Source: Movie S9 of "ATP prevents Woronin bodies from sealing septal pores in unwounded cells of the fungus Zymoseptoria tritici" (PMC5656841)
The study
Hyphal cells are separated by septa, each with a small central pore. Woronin bodies are small organelles found near these pores. The authors rupture single cells with a 405 nm laser pulse (200 ms) and use live imaging and electron microscopy to study the septum and its Woronin bodies.

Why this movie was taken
To follow a Woronin body protein and the plasma membrane together after a cell is injured. Cells express ZtHex1-eGFP (green; major Woronin body protein) and mCherry-ZtSso1 (red; a syntaxin with a transmembrane domain, marking plasma membrane, including at the septum). Two rows, apparently two examples; columns are ZtHex1, ZtSso1 and merge. The injured cell is not labelled. The clock shows seconds and milliseconds after wounding, 0.000 to 7.417, about 0.1 s per frame. Scale bar 1 µm.

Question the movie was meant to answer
After one cell is ruptured, what happens to the ZtHex1 and ZtSso1 signals at the septum, where, and how fast?

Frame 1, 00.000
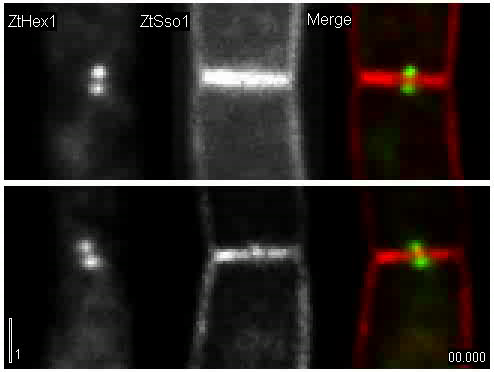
In these hyphae, neighbouring cells share a cross-wall whose small central pore lets cytoplasm pass between them. Woronin bodies wait beside that pore. In other filamentous fungi they are peroxisome-derived organelles with a dense Hex1 core, often tethered near the septum, and they plug the pore when a neighbour bursts and loses its turgor. The experiment ruptures one cell and asks whether ZtHex1 moves to the pore, how quickly, and whether the septal plasma membrane marked by ZtSso1 changes with it.

At time zero both septa still look poised rather than plugged. Each carries two ZtHex1 spots near its middle, one on either side and about 0.4 µm apart, so each cell probably holds at least one Woronin body on its own side of the pore. A single spot could hide several bodies, since they are near the resolution limit. ZtSso1 is stronger along the septum than along the side walls, as expected where two plasma membranes lie back to back, although syntaxin could also be enriched there. The lower septum's signal is uneven near the Woronin bodies, perhaps because the pore interrupts the membrane, but the pore itself is not resolved. Neither example yet reveals which cell was injured.

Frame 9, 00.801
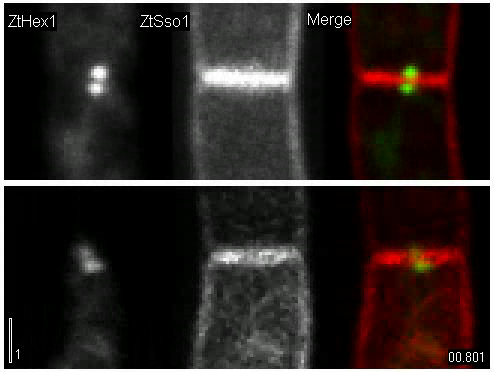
Both septa hold their Woronin bodies in place for the first 0.7 s, so sealing has not visibly begun. The upper pair stays as two ZtHex1 spots straddling an unchanged septum right through 0.8 s.

The lower septum changes abruptly within about 0.1 s, between 0.70 and 0.80 s. Its ZtHex1 spots dim and blur, the one above more, and the faint haze in the adjoining cytoplasm fades. At the same time ZtSso1 spreads into a broader septal band, and a mesh-like signal appears inside the cells, strongest below. So sudden a shift probably marks the pressure loss reaching this septum and tilting or displacing it. Focus may also have moved to a different depth, exposing membrane above or below the mid-plane, and a contrast rescale could add to the interior signal. New syntaxin delivery is unlikely this fast. The two Hex1 lobes have not clearly merged at the pore, and which cell burst remains uncertain.

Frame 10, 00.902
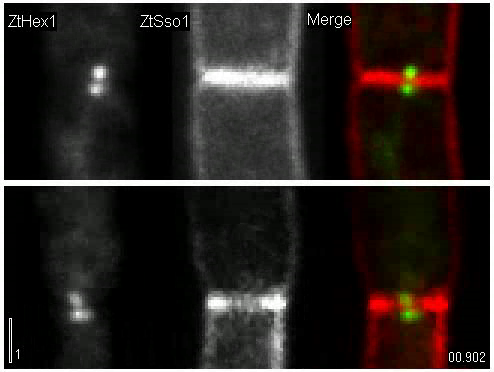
The lower example now shows a mechanical response that fits turgor loss in the cell below the septum. Within 0.1 s the septum shifts about 1 µm toward that cell, which narrows from roughly 2.3 to 1.7 µm beside it, while the cell above stays broader and tapers into the cross-wall. Probably the lower cell burst and its elastic wall recoiled, leaving the upper cell pressurised. Recoil of the whole hypha or a change in focal depth could contribute, so this identification is tentative.

The Woronin bodies ride with the septum rather than being swept away, which suggests they are held there. Their ZtHex1 lobes sharpen but stay separate; the upper one overlaps the septal plane, and its small shift relative to the septum is too slight to prove plugging. ZtSso1 is now strong at the septal flanks and weak around the Woronin bodies, perhaps because the central membrane is bowed or out of focus.

The upper example remains unchanged and poised.

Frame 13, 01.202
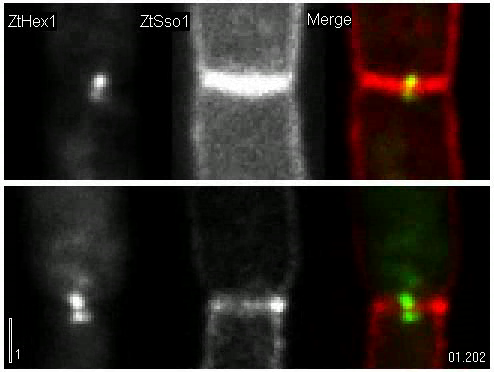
The upper septum now begins to respond, about 0.2 to 0.3 s after the lower one. Between 0.90 and 1.20 s its centre bows roughly 0.1 µm toward the cell below, as a flexible partition would if that cell lost turgor and the cell above stayed pressurised. The Woronin body on the upper side moves about 0.2 µm the same way, outpacing the septum, so ZtHex1 overlaps the ZtSso1 band while the lower spot dims into a tail. Pressure-driven flow probably pushes the body into the pore from the intact cell, although tilt or focus could also bring the spots together, and a tight seal cannot be seen. The ZtSso1 band thickens, but the interior brightens too, so this does not establish membrane recruitment.

The lower septum has stopped moving and its two ZtHex1 lobes hold position. The cell above rounds toward the cross-wall and its ZtHex1 haze strengthens, consistent with retained turgor and cytoplasm. ZtSso1 fades unevenly, probably from focus or tilt.

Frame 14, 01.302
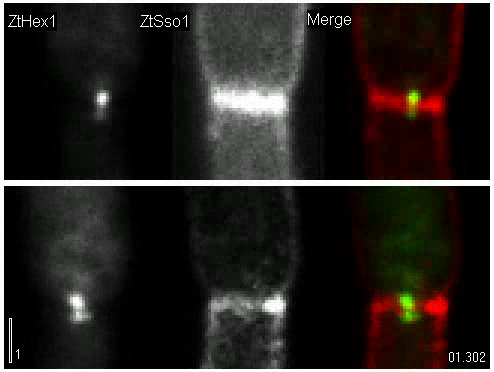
The upper cell pair now goes through the recoil that the lower pair showed about 0.4 s earlier. Within 0.1 s the septum shifts about 0.4 µm toward the cell below, and that cell narrows beside it from roughly 2.2 to 1.6 µm while the cell above stays wide and rounds into the cross-wall. The ZtHex1 haze below falls by more than half in the same step. Together these strengthen the reading that the lower cell lost turgor and its stretched wall shrank elastically, although a focus change could add to the loss of haze.

The Woronin body travels with the septum, its bright ZtHex1 core on the intact-cell edge of the ZtSso1 band and a dim tail reaching through. It is therefore held at or near the pore, but has moved no deeper relative to the septum; a seal remains unproven. The septum looks shorter and less bowed, perhaps because its rim contracted or tilted.

The lower pair's Woronin bodies stay put. Its ZtSso1 becomes patchier and brighter at one flank, possibly crumpling membrane or altered focus.

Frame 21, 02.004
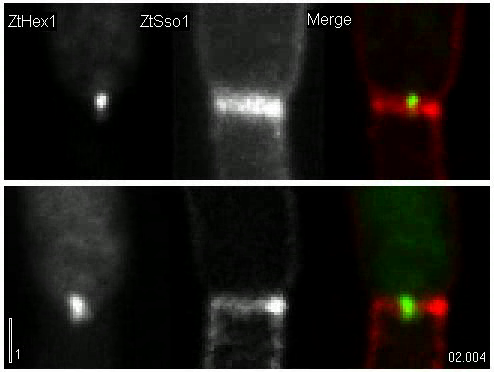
The fast mechanical phase is over, and both septa now settle with ZtHex1 gathered at the cross-wall. In the lower pair, the two lobes, still separate at about 1.5 s, tighten by about 1.7 s into one elongated spot overlapping the septal plane. The Woronin bodies are probably packing into or against the pore, although rotation or defocus could also blur two bodies into one. In the upper pair, the core stays on the intact-cell side of the ZtSso1 band while the tail below dims and shortens, so little ZtHex1 remains in the ruptured cell beside the pore.

The intact lower-pair cell keeps its width and its ZtHex1 haze, with no sign of draining into the darker cell below. That fits a restricted pore but does not prove a seal. The haze dips at about 1.6 s and recovers within 0.3 s, too quickly for loss and replacement of protein, so focus or display level is likelier.

The lower ZtSso1 band becomes straighter, still brightest at one flank, while the interior mesh fades from about 1.6 s. Neither septum shows clear ZtSso1 accumulation at the pore.

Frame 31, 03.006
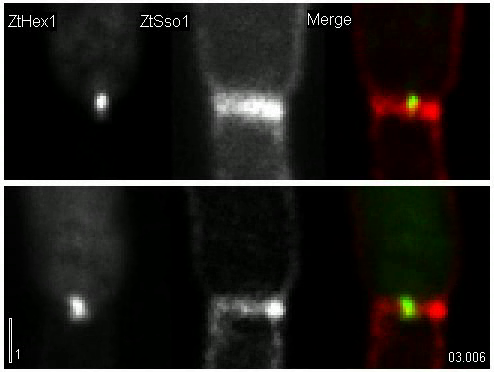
Both septa now hold a stable arrangement: over this second the cross-walls barely move, and ZtHex1 stays where the recoil left it. The lower pair's Woronin bodies remain one elongated spot across the septal plane, and the upper pair's core stays on the intact-cell edge of the ZtSso1 band. With one neighbour apparently depressurised, the pressure difference probably presses the bodies against the pore, so holding still fits a plug in place, though tethering would look similar.

The intact cells keep their width and rounded ends, so they seem to retain turgor. The lower pair's intact cell gradually loses ZtHex1 haze, but none gathers in the ruptured cell beside the septum; bleaching or focus is likelier than leakage, although dilute leakage could go unseen.

The lower septal membrane starts to show a small feature at the plug. From about 2.5 s ZtSso1 is some 25% brighter at the Woronin bodies than on either side of them, in every frame to 3.0 s, whereas it was level there at 2.1 to 2.4 s. Membrane may be gathering or folding around the bodies, but the rise is small and an uneven ZtSso1 excess had been there before, so recruitment is not yet shown. The upper septum is too bright in ZtSso1 to judge.

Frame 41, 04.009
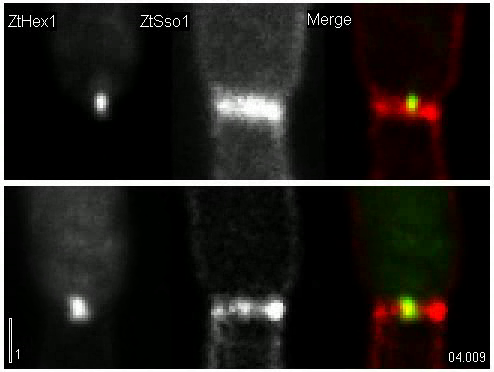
Both cross-walls stay mechanically settled for this second, with the intact cells still wide and rounded and their ruptured neighbours still narrow. The Woronin bodies hold their positions: the upper pair's ZtHex1 core remains on the intact-cell edge of the septum, and the lower pair's single spot still spans it. No ZtHex1 escapes visibly into either ruptured cell. Lasting arrest under a probable pressure difference fits a plugged pore, but flow through the pore is not measured here.

The lower septal membrane keeps its local ZtSso1 excess at the Woronin bodies. The patch coincides with ZtHex1 in every frame of this second, on average about a quarter brighter than the septum beside it and nearly half brighter at 4.0 s. Membrane could be gathering around the lodged bodies, either pressed there or delivered by vesicles. The rest of the beaded ZtSso1 pattern rearranges from frame to frame and one flank stays brightest, so the site at the plug is a weak but steady feature within a changing band. The upper septum's overlap fluctuates without a clear trend.

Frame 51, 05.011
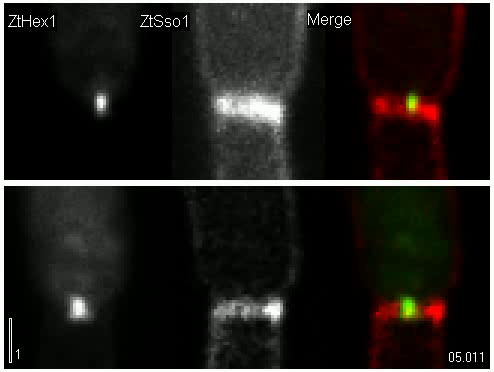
The ZtSso1 patch at the lower Woronin bodies flickers but persists. It weakens at about 4.2 s and almost vanishes at 4.4 s, then returns within 0.1 s, averaging close to 30% brighter than the septum on either side over the whole second. At 5.0 s it is again faint, and ZtHex1 stands out with less overlap. These single-frame dips are too short for membrane to leave and return, so noise, focus or display level probably causes them. Some membrane therefore probably stays concentrated at the plug, pressed or folded there by the bodies or added by vesicles. The strong ZtSso1 signal at one flank also persists, perhaps folded membrane or a tilted septal rim left by the recoil.

Otherwise both cell pairs remain settled. The Woronin bodies stay at their septa, the intact cells stay wide and rounded, and no ZtHex1 collects in the ruptured neighbours. About 4 s after the recoil, this stability fits sustained pore closure, with the intact cell's turgor probably pressing the body in place. Tethering could still hold the bodies without a complete seal.

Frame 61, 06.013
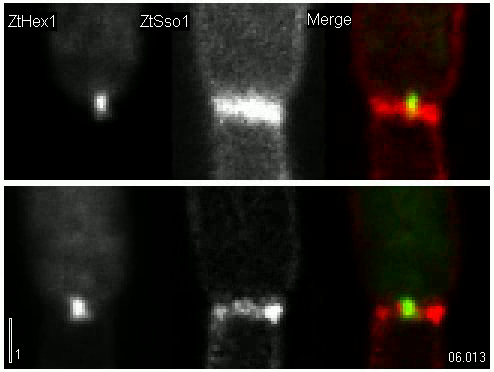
Both septa stay closed to visible ZtHex1 escape for another second, about 5 s after the recoil. The Woronin bodies do not shift, the ruptured cells stay narrow and dark beside the septum, and the intact cells keep their rounded ends, so the intact cells probably still hold turgor against the plug.

The cytoplasm of the lower pair's intact cell is not frozen, however. A faint ZtHex1 patch there, distinct at 5.0 s, spreads into an even haze by 6.0 s without moving toward the septum. Probably weakly labelled organelles or cytoplasm are drifting locally or out of focus, rather than streaming to the pore.

The membrane at the lower plug becomes more distinct. ZtSso1 there now averages about 40% brighter than the septum on either side, is present in every frame, and overlaps ZtHex1 as a small spot at 5.8 s and a slight arch at 6.0 s. Slow strengthening at the site of the bodies fits membrane gathering or folding around the plug, although noise between frames is large, and exposure of membrane already there by a changing septal shape would look similar.

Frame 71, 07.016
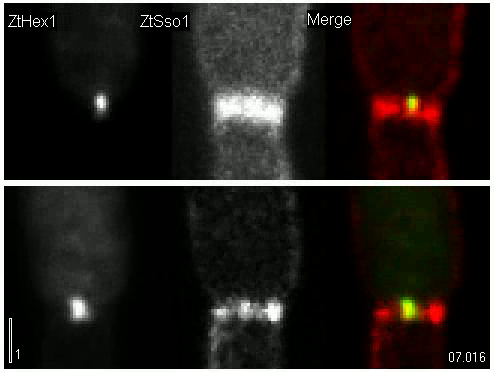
Both septa remain sealed to any visible ZtHex1 leakage about 6 s after the recoil. The Woronin bodies stay lodged at the cross-walls, and the intact cells stay wide beside their narrow, dark neighbours, so the arrangement set up within the first 2 s appears stable. The lower pair's ZtHex1 signal vanishes and returns unchanged around 6.3 s, including the cytoplasmic haze, which is a dropped image rather than loss of the bodies. The ZtSso1 spot at the plug remains in that frame, which makes spill-over from ZtHex1 a less likely source of it.

In the lower septum, ZtSso1 keeps changing between an arch and separate patches, but its brightest point away from the flanks stays at the Woronin bodies in every frame and ends strongly overlapping ZtHex1. The arch now lies just under 0.1 µm nearer the intact cell than the septum on either side of it. Membrane therefore probably remains gathered or folded over the intact-cell face of the plug, though whether it was added or merely reshaped cannot be told. It does not swell into a bubble or ring.

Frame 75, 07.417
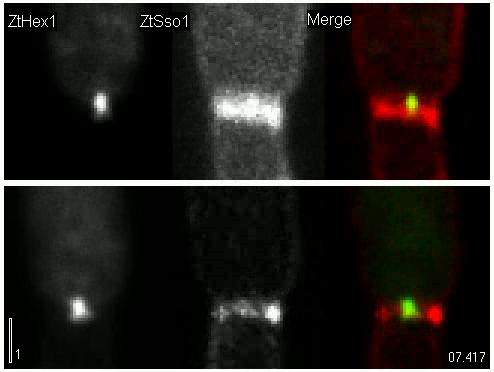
The plugged arrangement holds to the end of the recording, about 6 s after the recoil. Each Woronin body stays lodged at its septum, the intact cells keep their width and rounded ends, and no ZtHex1 appears in the narrow ruptured cells. The intact cell's turgor probably keeps pressing the body against the pore, although tethering could also hold it and flow was never measured.

In the lower septum, the central ZtSso1 signal forms an arch, brightens by 7.3 s, then fades at 7.4 s. ZtSso1 along the side walls fades at the same moment, and the patch stays about a quarter brighter than the septum beside it, so this is probably signal flicker or focus rather than membrane leaving the pore.

Across both examples, the clear response is mechanical and fast: the septa shift at 0.8 to 1.3 s, and ZtHex1 settles at the cross-wall by 2 s. ZtSso1 responds more slowly and weakly: in the lower pair it is consistently concentrated at the Woronin bodies from about 2.5 s and slowly strengthens, which fits membrane gathering at the plug. The upper septum gives no clear peak, so one example cannot settle whether this is recruitment.

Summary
Neighbouring hyphal cells share cytoplasm through a septal pore, so one burst cell could drain the next. Woronin bodies wait beside the pore as potential plugs; in this species they are about 130 nm wide and the pore about 40 nm (PMC5745230). At 0 s, ZtHex1 formed two spots astride each septum. From 0.7 to 0.9 s in the lower pair, and from 0.9 to 1.3 s in the upper, the septum moved toward the cell below, by about 1.1 and 0.5 µm. That cell narrowed and its ZtHex1 haze faded, while its neighbour stayed wide with a rounded end. The lower cells therefore very probably burst and their walls recoiled; in the study's recordings with the injured cell labelled (Movies S3 and S7), it is likewise the narrowing cell, toward which the septum moves. The upper septum first bowed toward the failing cell.

ZtHex1 travelled with both septa and consolidated by about 2 s, into a spot on the intact-cell edge in the upper pair and across the septum in the lower. It stayed there until 7.4 s. Pressure from the intact cell probably presses the bodies onto the pore, but tethering could also hold them.

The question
The movie answers partly. Timing and place of the ZtHex1 response are clear: paired spots at 0 s, rearrangement between about 0.7 and 2.0 s, and one stable spot at each septum at 3.0, 5.0 and 7.4 s. The upper pair's spots converge by 1.2 s, whereas the lower pair's merge between 1.5 and 1.7 s.

ZtSso1 remains along the septum, which shifts, shortens and becomes uneven. In the lower septum it also has a small local excess at the Woronin bodies: absent at the recoil, consistent from about 2.5 s, some 25% above the neighbouring septum until 5 s and 30 to 40% afterwards. Single frames flicker, but the position does not. This fits membrane gathering or folding at the plug; the upper septum is too bright to confirm it, and new delivery is not separated from reshaping. Sealing is inferred, because neither the pore nor flow through it is resolved.

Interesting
First, each septum shortens from about 2.0 to 2.2 µm to 1.6 µm with the recoil. Turgor may stretch the cross-wall, and its release might narrow the pore. I am fairly sure of the shortening, though tilt could contribute, but not of any pore change. Three-dimensional imaging during osmotic shifts and electron microscopy of pore diameter would test it.

Second, ZtHex1 on the ruptured side of the upper septum dims to a tail and disappears, yet no released body is seen. In related recordings, bodies in the ruptured cell stay attached to the septum (PMC5745230), so this one may be hidden or packed into the pore rather than lost. I am unsure. Labelling the two cells' bodies differently by photoconversion before wounding would show its fate.

Third, the ZtSso1 excess at the lower plug forms a slight arch, just under 0.1 µm toward the intact cell. In the study's Movie S10, ZtSso1 gathers at a Woronin body that then swells into a ring, so this arch could be a mild form of the same response, though no ring forms here. My confidence is moderate that the excess is real and low on its cause. Three septa carrying only labelled syntaxin (Movie S3) show bright flanks after recoil but no steady central spot, so the flanks probably reflect the recoil itself. Z-stacks with a lipid dye and a second membrane protein would separate delivery, folding and tilt.

